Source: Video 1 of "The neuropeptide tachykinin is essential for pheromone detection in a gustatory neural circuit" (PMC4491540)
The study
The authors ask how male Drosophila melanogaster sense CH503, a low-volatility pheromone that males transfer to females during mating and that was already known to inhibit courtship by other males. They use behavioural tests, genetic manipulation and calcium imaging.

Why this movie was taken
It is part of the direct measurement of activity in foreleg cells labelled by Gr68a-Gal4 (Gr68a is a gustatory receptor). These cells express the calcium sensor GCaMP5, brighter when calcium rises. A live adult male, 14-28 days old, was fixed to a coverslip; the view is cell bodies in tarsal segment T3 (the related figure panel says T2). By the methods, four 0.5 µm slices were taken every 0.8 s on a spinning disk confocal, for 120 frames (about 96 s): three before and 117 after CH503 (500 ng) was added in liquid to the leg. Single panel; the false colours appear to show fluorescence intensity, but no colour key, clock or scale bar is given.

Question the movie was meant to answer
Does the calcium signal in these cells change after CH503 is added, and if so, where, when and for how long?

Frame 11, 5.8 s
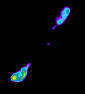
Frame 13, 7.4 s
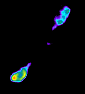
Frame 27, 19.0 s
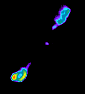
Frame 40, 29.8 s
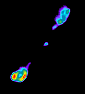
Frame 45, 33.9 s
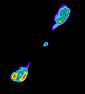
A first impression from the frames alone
The strongest calcium signal passes from the far end to the rim of the lower cell. Frames: the far end leads from 4 to about 19 s and is strongest around 13-16 s. The rim catches up by 24-30 s, is strongest around 38-57 s, and is still the brightest part at 96 s, after the far end has lost about a third. The dominant site therefore changes within one soma. Inference: entry could begin at one pole and be followed by slower entry or store release at the other, with different clearance. Two closely packed cells with different time courses, one at each pole, are also possible. Local tilt is the main rival. Uniform bleaching or illumination change cannot reverse the order of the two sites.

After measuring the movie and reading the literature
Brightest spot switches sides as cell image moves
In one fly-leg cell given a pheromone the brightest spot really does switch from one side to the other after about 40 seconds, but the cell's image also moves during the recording, and without a movement marker a shift in tilt or focus is the likelier, though unproven, cause.

The cause of this switch cannot be tested with what was published: there is no volume marker, no raw z stack and no solvent-only movie of these cells. What follows separates what is seen from what is guessed.

Seen: in the one lower cell, the brightest spot moves from the far end to the rim. The colours were converted back to numbers exactly and read against the key in Figure 3C, taking the map as ΔF/F. The rim-to-far ratio goes from 0.92 in frames 18-27 to 1.10 at the end, crossing at about 31-42 s. It is modest: the far end loses about 17% of its ΔF/F, not a third, and the summed halves do not reverse. The other cell in view also switches poles, so 2 of 2 cells in 1 movie; the other two movies show ppk23 neurons and cannot replicate it.

Also seen: the lower cell's image turns and widens at equal total signal. This is not a by-product of changing brightness: a made-up change of pole brightness gives about 1 degree of turn, whereas the real data give 18. Motion in the plane accounts for 44-61% of the change, and the small middle spot moves in step with the turn.

Several measurements go against movement as the whole answer. The turn is 65% done by frame 30, when the ratio has not begun to change. In-plane warping predicts a rim of 123 key units where 185 is seen. A flexible brightness map without motion fits better than affine motion in 6 of 6 comparisons, and the upper cell switches poles with hardly any turn. Fast fluctuations of angle and ratio are unrelated. The two cells' switches do share a slow time course, which suits a common tilt or focus drift through four 0.5 µm slices, but also a common stimulus.

I therefore put slow tilt, focus or deformation at about 50%, two adjoining cells at 18%, true calcium domains at 17%, and swelling or uneven signal loss at 13%. The artefact label is a judgement, not a demonstration.

The source paper prints the frames in Figure 3C but discusses whole-cell tonic responses only; the other Figure 3 supplements add no pole traces. Ordered calcium delays within a soma are known from ratiometric work within about a second; a two-channel ratio is the recognised guard against such motion. A red marker in the same cell, with a solvent-only control, would decide it.

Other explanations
1. Two closely packed cells or processes, one per lobe: about 18%. For: two lobes about 9 px apart; slow ratio change separate from the turn; Methods say some adjacent bodies (ppk23) could not be told apart. Against: one stem; object about 4.5 x 2.6 µm by the figure bar (my estimate), which fits one soma with a dark nucleus. Nuclei cannot be counted here.
2. True calcium domains in one soma, early at one pole, slower at the other: about 17%. For: switch lags the movement; in-plane motion fails at the rim; gain map fits better in 6 of 6; 2 of 2 cells switch. Against: cell moves in the same recording, half-cell sums do not reverse, only about 20% ratio change in F/F0, no marker.
3. Swelling or shape change after adding fluid, or uneven loss of signal: about 13%. For: minor axis widens. Against: major axis shortens 20.3 to 18.5 px; no solvent movie to test it.
4. Uniform bleaching, lamp drift, saturation, repeated frames: about 2%. Uniform change cannot reverse order; at most 1 near-white pixel, in 6 frames; no identical pair among the 117 visible frames.

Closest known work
Nearest opened: PMC9795003 (passages): regional calcium delays inside hippocampal somata with ratiometric Fura-2, sub-membrane, then centre, then nucleus, within about 1 s. Same: ordered compartments in one soma. Different: ratiometric, far faster, not pole to rim. Left as new, if real: a slow (about 40 s) pole switch in a leg taste cell, unproven here.
PMC4491540 (opened): same recording, whole-cell tonic response only.
PMC8322158 (opened, passages): two-channel ratio could reduce noise from out-of-plane motion; the missing control here.
PMC3571953 (opened, passages): GCaMP in single Drosophila taste neurons, peaks at 1-3 s or 20-30 s by dose; no subcellular analysis in the passages returned.
PMC1950097 (abstract only): somatic calcium enters the nucleus.

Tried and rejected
Frame noise (reversal many SE); saturation and repeated frames; display-threshold growth (matched total signal); simple shift (21%) and affine warp (61%, but rim 123 vs 185) as full explanations; pure pole gain as a full explanation, because it does not produce the observed turning; movement and switch as one event, because the switch lags; fast coupling of angle and ratio (none); replicate in Videos 2 and 3 (not comparable).

